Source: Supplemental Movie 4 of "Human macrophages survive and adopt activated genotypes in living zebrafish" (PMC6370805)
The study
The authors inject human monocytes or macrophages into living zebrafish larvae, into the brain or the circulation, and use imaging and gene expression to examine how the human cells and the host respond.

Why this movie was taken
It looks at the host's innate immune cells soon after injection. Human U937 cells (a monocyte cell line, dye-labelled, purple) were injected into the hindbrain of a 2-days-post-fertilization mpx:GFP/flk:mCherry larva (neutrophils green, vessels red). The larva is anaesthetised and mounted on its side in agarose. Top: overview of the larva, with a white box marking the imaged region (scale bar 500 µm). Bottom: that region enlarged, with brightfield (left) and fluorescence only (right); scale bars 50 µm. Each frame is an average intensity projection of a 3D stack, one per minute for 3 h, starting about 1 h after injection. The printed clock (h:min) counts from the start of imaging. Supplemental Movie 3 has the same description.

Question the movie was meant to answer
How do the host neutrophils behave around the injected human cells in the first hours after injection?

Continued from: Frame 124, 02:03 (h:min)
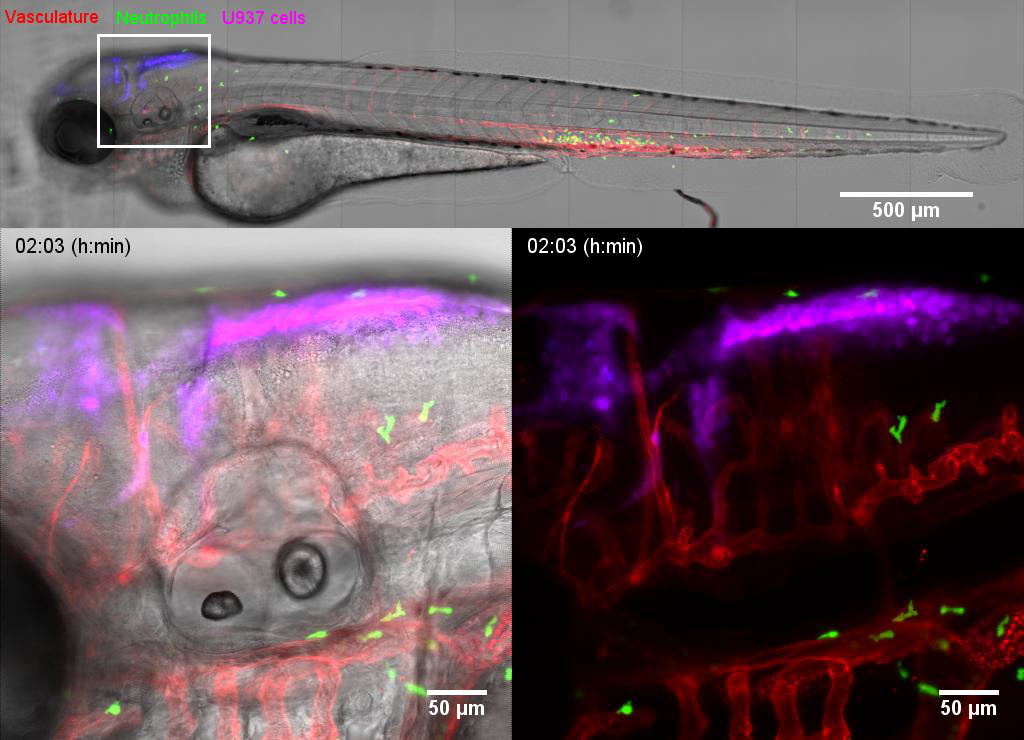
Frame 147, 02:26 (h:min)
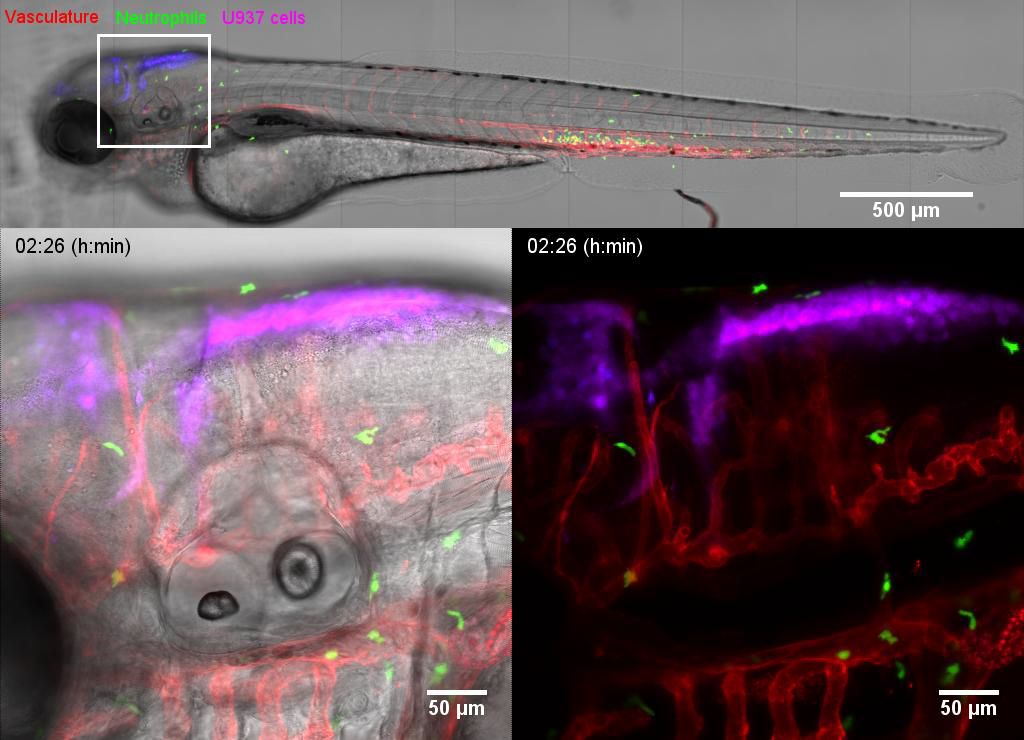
Host neutrophils now visit the human cells in greater numbers, three overlapping the sheet at 02:08, yet they keep turning over and no lasting ring of attackers forms. Two that had crawled toward each other along the dorsal margin met over the sheet at 02:06 and parted. One of the pair beneath the graft joined at 02:07 and crossed to the dorsal margin by 02:10. Another left ventrally, crawling about 100 µm to the hindbrain vessels by 02:15, then turned back. A neutrophil over the sheet from 02:15 came off its lower edge by 02:20 and met that returning cell at 02:22. They parted at once: one climbed over the sheet to the dorsal margin by 02:26, the other retreated about 60 µm, though which was which is lost at contact. A separate neutrophil came forward along the roof, turned, and left beneath the caudal end.

Two neutrophils have re-entered the tissue between eye and ear, which was as busy in the first ten minutes. Beside a vessel there, a single dye-labelled cell climbed about 18 µm between 02:10 and 02:15; it could be a U937 cell or a host macrophage carrying dye. Departing neutrophils carry no visible label, so killing or uptake by them remains unsupported.

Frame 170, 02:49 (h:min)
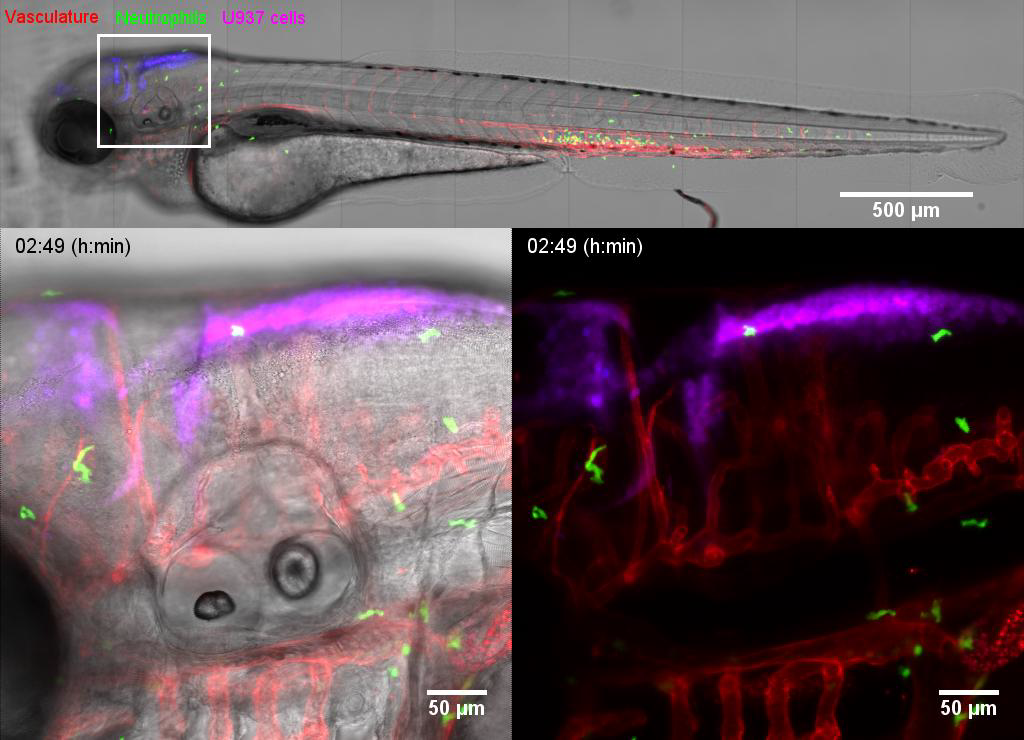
Host neutrophils now circulate between the human cells and the ear region, each reversing on its own, so surveillance stays brisk without becoming a siege. One neutrophil from the dorsal margin rounded the front of the U937 sheet by 02:34, crawled tailward beneath it at roughly 14 µm/min, then doubled back and has overlapped the sheet since 02:43. At 02:49 it is compact and nearly in place, perhaps pausing or touching human cells. Its bright overlap alone does not show uptake.

Another, probably the one that had reached the dorsal margin at 02:26, crossed the sheet tailward and left its lower edge by 02:32. It ran forward below the graft, then turned ventrally after 02:40 to the hindbrain vessels. A third climbed along a vessel in front of the ear to the ventral U937 column, overlapped its edge at 02:41, then retreated, so vessels may serve as tracks. Meanwhile one came in around the caudal end to the underside and another is climbing behind it.

The neutrophils behind and below the ear supply plausible newcomers. The sheet has faded and thinned gradually from its ventral side, most at the caudal end and not where this neutrophil lingers; dye loss, a depth shift or rearrangement fits better than attack.

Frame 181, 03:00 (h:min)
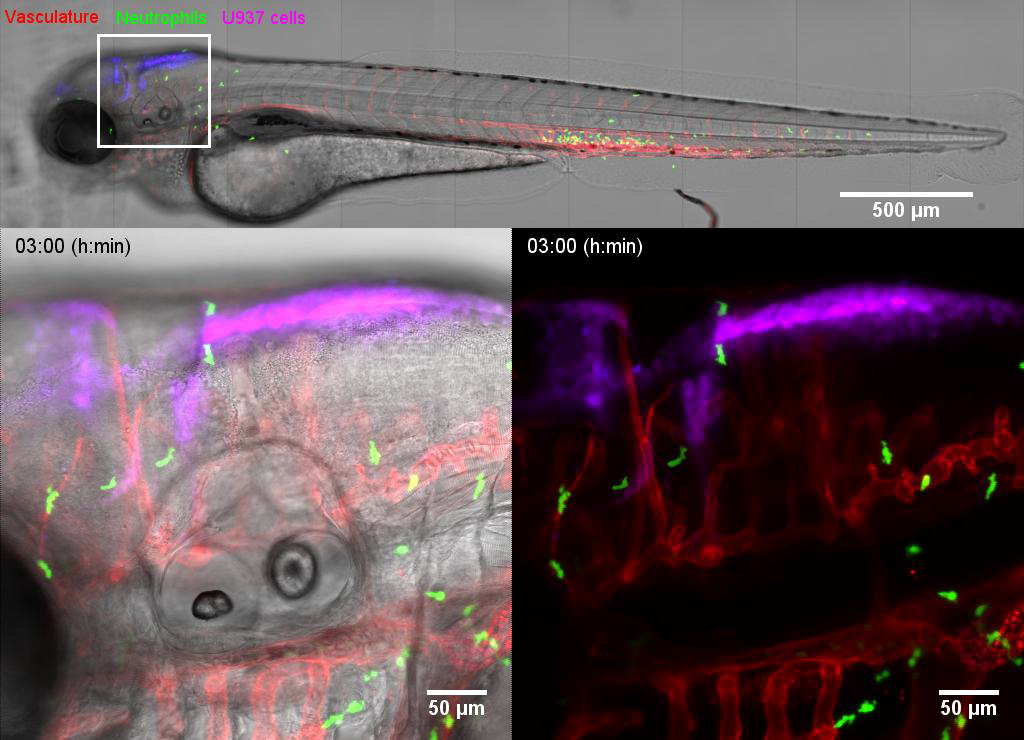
Host neutrophils end the three hours, about four hours after injection, still visiting the human cells one by one. The neutrophil within the front of the U937 sheet stayed there from 02:43 to about 02:57, reshaping over some 10 µm, then crawled out rostrally at roughly 12 µm/min. This is the movie's longest unbroken overlap with the sheet, about a quarter of an hour. It fits local probing or brief adhesion, and the cell carried off no obvious dye. By 03:00 two neutrophils flank that tip; the second came tailward along the roof as a faint cell.

At the caudal underside, both approaching neutrophils turned back. One retreated ventrally about 70 µm and touched another that climbed to meet it before two cells separated again. In front of the ear, one neutrophil crossed the radial vessels to just below the ventral U937 column, and more entered behind it. Nearby, the single dye-labelled cell has kept climbing slowly along its vessel.

The head holds about as many neutrophils as in the first quarter hour, after a mid-movie dip, and the thinner, paler graft has not become a lasting focus. A weak graft cue, the needle wound and general surveillance remain possible; an uninjected or vehicle-injected larva would help separate them.

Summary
Host neutrophils (mpx:GFP) surveyed the human cells by crawling through brain tissue, stopping, repolarising and turning. U937 cells began as a dense sheet along the dorsal hindbrain, probably in the ventricle. From 00:00 to 00:31 about three neutrophils visited and left it, one returning by 00:23. By 00:54 one patrolled the dorsal margin while another sat rounded over a hindbrain vessel. From then until about 01:40 the graft had almost no visitors. Traffic then recovered: one neutrophil entered at 01:44 and stayed at the sheet or its margin for about twenty minutes, several lined the dorsal margin at 02:03, and three overlapped the sheet at 02:08. At 03:00 two flanked the graft's front tip. Crawling bouts ran at roughly 6–20 µm/min, which fits actin-driven migration; overlaps lasted from a minute or two to about fifteen minutes. Neutrophil number in the imaged head fell from about 17 to 12–13 mid-movie and returned to about 16. U937 dye fell by roughly a third and the sheet thinned from its ventral side. The label does not report neutrophil activation, and host macrophages were not visible.

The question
The movie answers partly. Neutrophils approach the human cells individually, touch or overlap them briefly, and leave; they neither accumulate steadily nor visibly engulf or destroy the graft, and departing cells carry no detectable dye. Contact at 00:23, dorsal-margin patrol at 00:54 and 02:03, three visitors at 02:08 and the fifteen-minute stay ending at 02:57 show this. The late traffic roughly restores the level of the first quarter hour, so net recruitment is not shown. The study's second U937 larva has still fewer visitors, and its bead-injected larvae show similar crawling and passing overlap with beads, so this behaviour is not specific to human cells. Projection cannot prove contact, and without an uninjected or vehicle-injected larva, attraction cannot be separated from wound response or ordinary surveillance.

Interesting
1. Neutrophils repeatedly reached the dorsal margin and front tip of the graft (00:54, 02:03, 03:00). The roof tissue or needle wound may guide them more than the human cells do. Confidence is moderate for the pattern, low for the cause. Vehicle injection, with the entry site mapped and tracking in 3D, would test it.

2. One dye-labelled cell beside a vessel in front of the ear climbed about 65 µm dorsally after 01:20, mostly slowly but near 4 µm/min at 02:10–02:15. It may be a U937 cell on the move, or a host macrophage that took up dye; at least one lipophilic tracer, DiI, probably transfers to host tissue in zebrafish xenografts (PMC10353338). The movement is clear, the identity is not. A human-specific genetic label with a macrophage reporter would decide it.

3. U937 dye faded through the whole sheet, and the sheet thinned most at its caudal end, where neutrophils lingered least. Label in the second U937 larva fell by a similar fraction, so bleaching or dye loss is likely, with cells also packing, dying or shifting in depth. Confidence that cells were lost is low. A membrane label, a death dye and unprojected stacks would distinguish these.

